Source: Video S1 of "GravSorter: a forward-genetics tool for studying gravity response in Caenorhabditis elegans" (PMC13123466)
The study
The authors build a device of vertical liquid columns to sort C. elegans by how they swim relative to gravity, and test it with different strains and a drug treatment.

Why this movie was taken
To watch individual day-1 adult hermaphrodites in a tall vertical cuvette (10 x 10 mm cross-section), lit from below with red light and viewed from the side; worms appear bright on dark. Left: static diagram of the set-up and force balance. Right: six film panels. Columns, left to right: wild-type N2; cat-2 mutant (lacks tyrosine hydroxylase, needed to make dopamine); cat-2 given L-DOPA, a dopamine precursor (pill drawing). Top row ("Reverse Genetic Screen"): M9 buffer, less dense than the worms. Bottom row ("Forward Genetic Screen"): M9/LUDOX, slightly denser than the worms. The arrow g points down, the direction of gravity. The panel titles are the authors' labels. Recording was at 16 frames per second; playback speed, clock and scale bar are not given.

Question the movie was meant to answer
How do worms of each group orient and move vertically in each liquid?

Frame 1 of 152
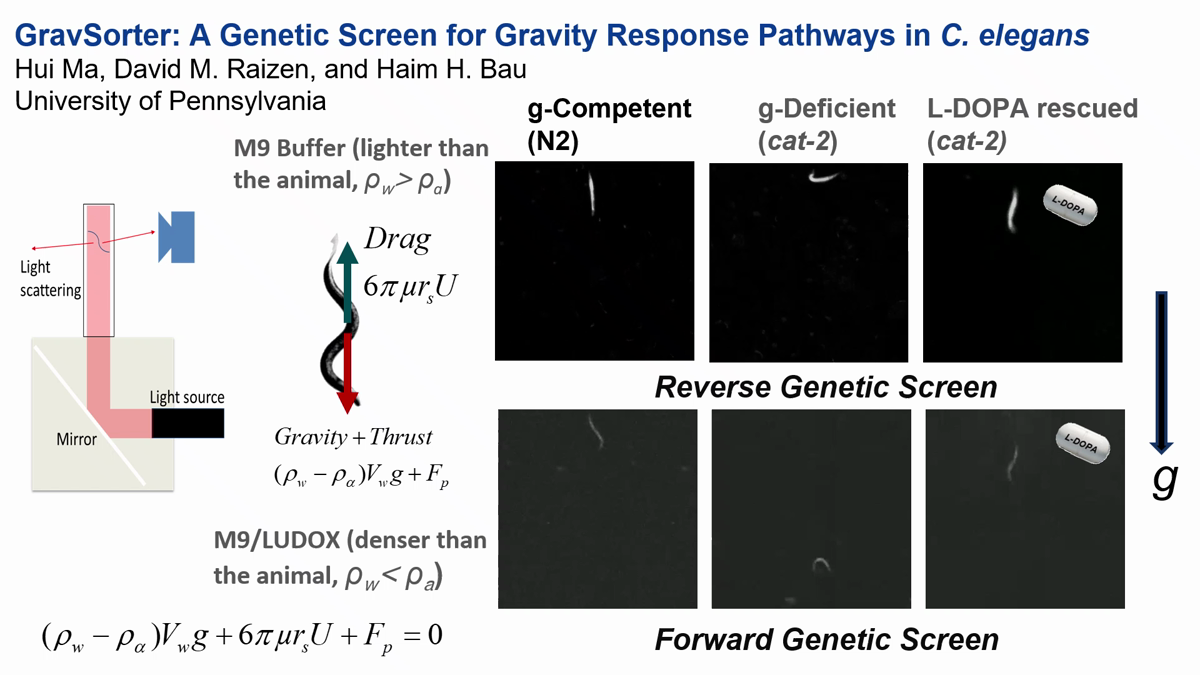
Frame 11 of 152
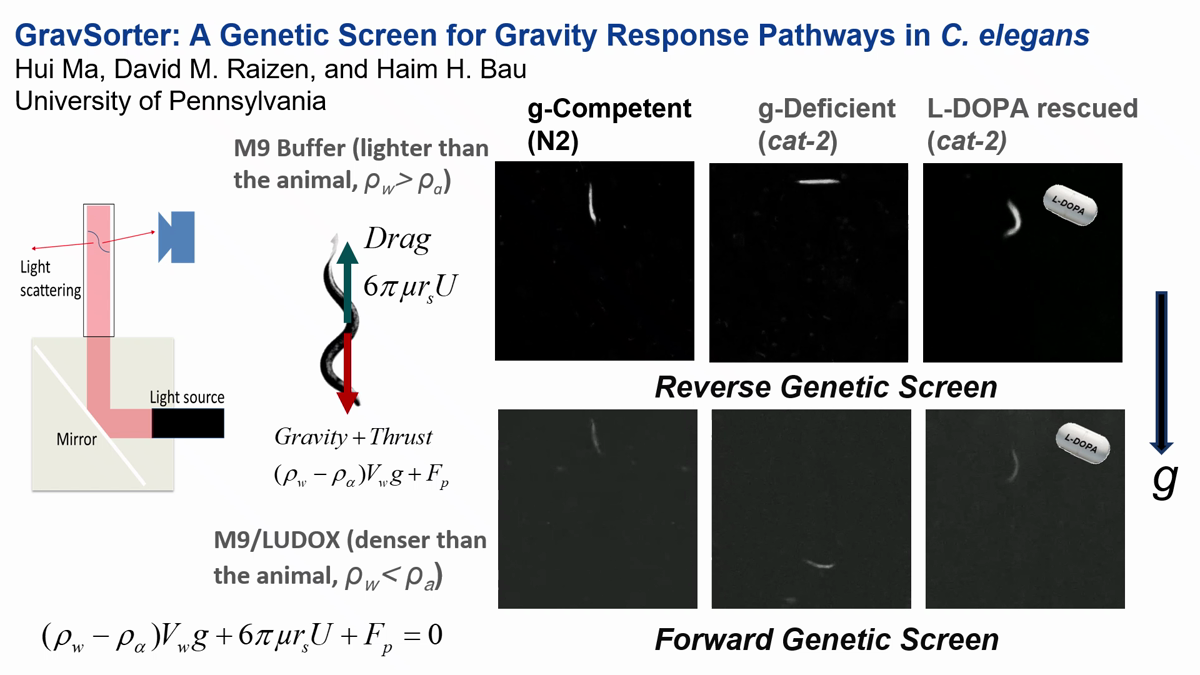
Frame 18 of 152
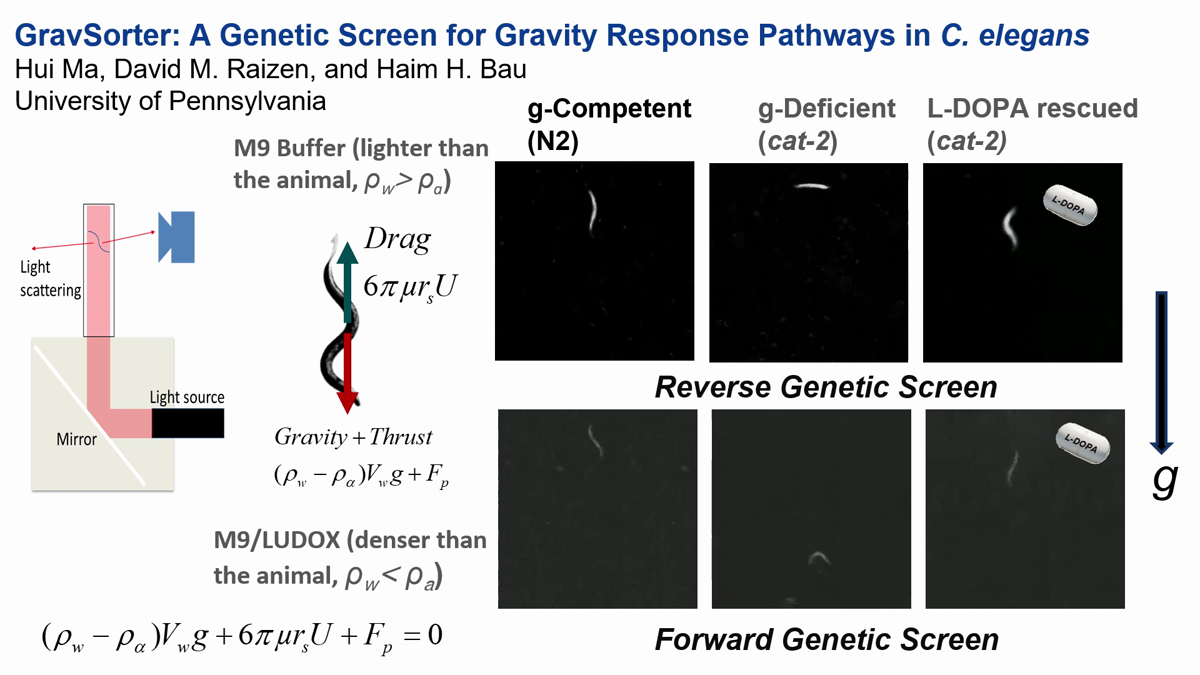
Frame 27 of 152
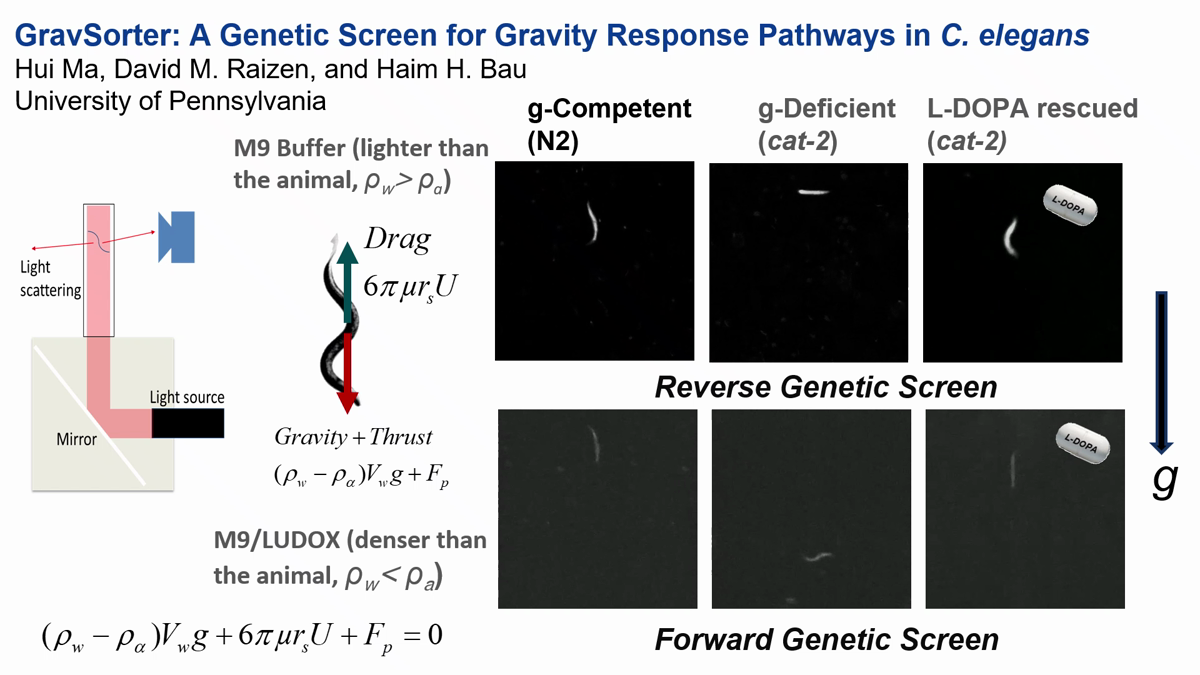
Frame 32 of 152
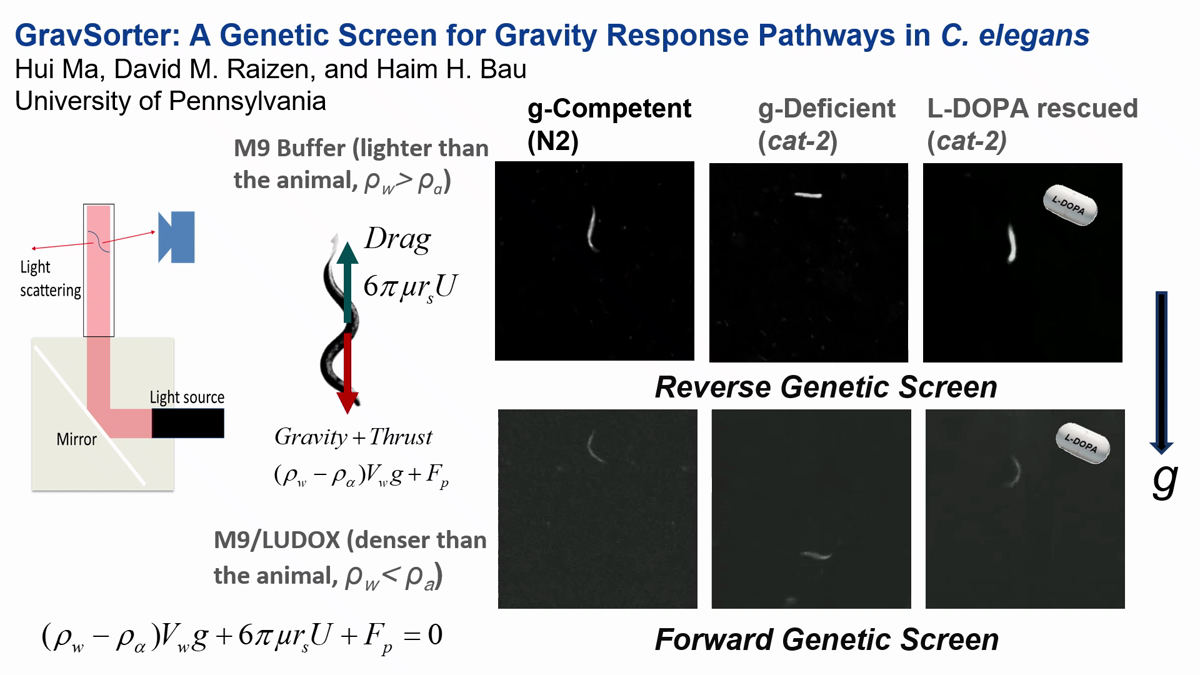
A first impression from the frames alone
Apparent bend depth waxes and wanes over several strokes, as if head-down swimmers slowly roll about their long axis. Seen: the treated worm bends deeply at about 5-27, looks almost straight at about 35-48, bends deeply again at 56-74, then is nearly straight at 87-91. The wild-type worm is shallow at 1-13, deep at about 35-70, nearly straight at 78-104 and deep again at 107-130. The straight spells last a stroke or more (about 12 frames), so they are not stroke phases. Descent stays about even through straight and bent spells, so propulsion seems not to fade. Inference: the bending plane turns edge-on and then face-on to the camera, which means roll, roughly half a turn in 45 frames (treated) and 80-90 (wild type). Roll in three-dimensional swimming is known, but its link to gravity alignment is not treated in the background. Roll would let dorsoventral bends steer in every plane, or average out a left-right bias and keep the path plumb. The notes read the straightness as momentary and did not notice that it recurs.

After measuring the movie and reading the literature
Worms diving head-down slowly roll in thin liquid
In this film, both worms that swim straight down in watery buffer seem to straighten for about two strokes, but they are still bending towards and away from the camera, because the plane of bending slowly turns, most likely as the body rolls, at about the rate already measured for a free-swimming worm.

Two things this movie cannot show come first: a second view of the same worms, needed to prove roll, and any causal link between roll and gravity.

What is seen: both head-down worms in M9 (2 of 2) appear to stop bending for about two strokes and then bend deeply again. With held and looped images removed, wild-type bend depth falls from about 11 pixels to 1.1 at frame 89 and returns to 11.6; the L-DOPA-treated worm falls from 11.2 to 3.6 near frame 41 and returns. Descent hardly changes.

They have not stopped bending. In the shallow spells the silhouette still ranges between 35 and 48 pixels (wild type) and 38 and 46 (treated). It brightens as it shortens (r -0.85, -0.89), and the lower end looks blunt. A straight worm would stay at full length. The rhythm of these few length changes is not significant by itself (p 0.08, 0.23).

The stronger test uses length as a clock that ignores which way the worm faces. Left and right strokes swap by half a cycle across the shallow spell in both worms (183 and 180 degrees); three stretches without one give 358, 353 and 1 degrees. This held in all 72 settings per worm and all 80 random image drop-outs. Brightness as the clock agrees, but less firmly for the treated worm: 69% of drop-out runs lie near a half cycle. So the bending plane passes through edge-on and emerges reversed. Body roll, one turn per about 9 and 13 strokes, is the simplest cause; a shifting non-planar beat remains possible. Each rate rests on one interval.

A role in gravity alignment is not supported. Both LUDOX worms stay head-down with steady bend depth over about eight strokes (minimum 0.81 and 0.76 of maximum), which excludes steady turning at the M9 rates. The untreated mutant, not aligned, also goes from shallow to deep bends, but it turns too much to count.

The source paper's passages, Figures 1-5, supplement text and Figs S3 and S5 do not report roll. Its Methods describe two orthogonal cameras, so the authors could settle this. Roll is known: PMC6040744 gives 8.5 strokes per turn in a swimming worm. The gravitaxis paper PMC8439010 measured head-tail angles, which do not record roll. What is left as new is small: turning during downward swimming in M9, and none seen in LUDOX, with one worm per condition.

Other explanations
1. Bending really fades in a fixed plane: about 2%. For: sideways bend shrinks. Against: length still varies, brightness rises as length falls, even descent, half-cycle swap.
2. Plane swings towards the camera and back: about 3%. For: would give the same foreshortening. Against: half-cycle swap in 2 of 2 worms, none in 3 of 3 control stretches.
3. Non-planar beat whose main plane shifts while the trunk does not roll: about 8%. For: one view, no body landmarks. Against: bending is known to be mainly dorsoventral; not tested here.
4. Editing, frame-hold or display artefact: under 2%. Held and looped images removed; LUDOX panels of the same video stay flat.
5. Separate claim by the reader, that roll steers or keeps the path plumb: untested causally, about 5%. Against: 2 of 2 LUDOX worms stay head-down with no shallow spell.

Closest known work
Nearest: PMC6040744 (opened), light-field microscopy. A wild-type worm swimming in buffer turns its plane of oscillation once per 8.5 +/- 0.3 strokes, called there the first measurement of 'rolling frequency'. Same: the phenomenon and nearly the rate (about 9 L-DOPA, 13 N2 here). Left as new: worms heading straight down, an L-DOPA-treated cat-2 worm, and no visible turning in LUDOX (1 worm per condition).
PMC8439010 (opened by passages): gravitaxis with two orthogonal cameras; head-tail polar and azimuthal angles, which do not capture roll; none in passages read.
PMC3578814 (opened by passages): 3D tracker; no roll found in passages.
Roll manoeuvres in 3D media (Bilbao et al.): recalled, not found by search, not read; a lead only.

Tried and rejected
Tracking failed on panel borders and a library attribute; fixed in a check. Length periodicity in the shallow spells alone is not significant (p 0.08, 0.23), so it is not used as proof. The brightness clock is less stable for the treated worm (69% with images dropped). Roll direction not obtained. LUDOX phase test not done (length signal too noisy). Untreated cat-2 in M9 keeps varying in length, 28-43 px, at bends under 2.7 px (frames 9-38), as for out-of-plane bending, but it also turns and coils, so not counted. Video S2 is a simulation.

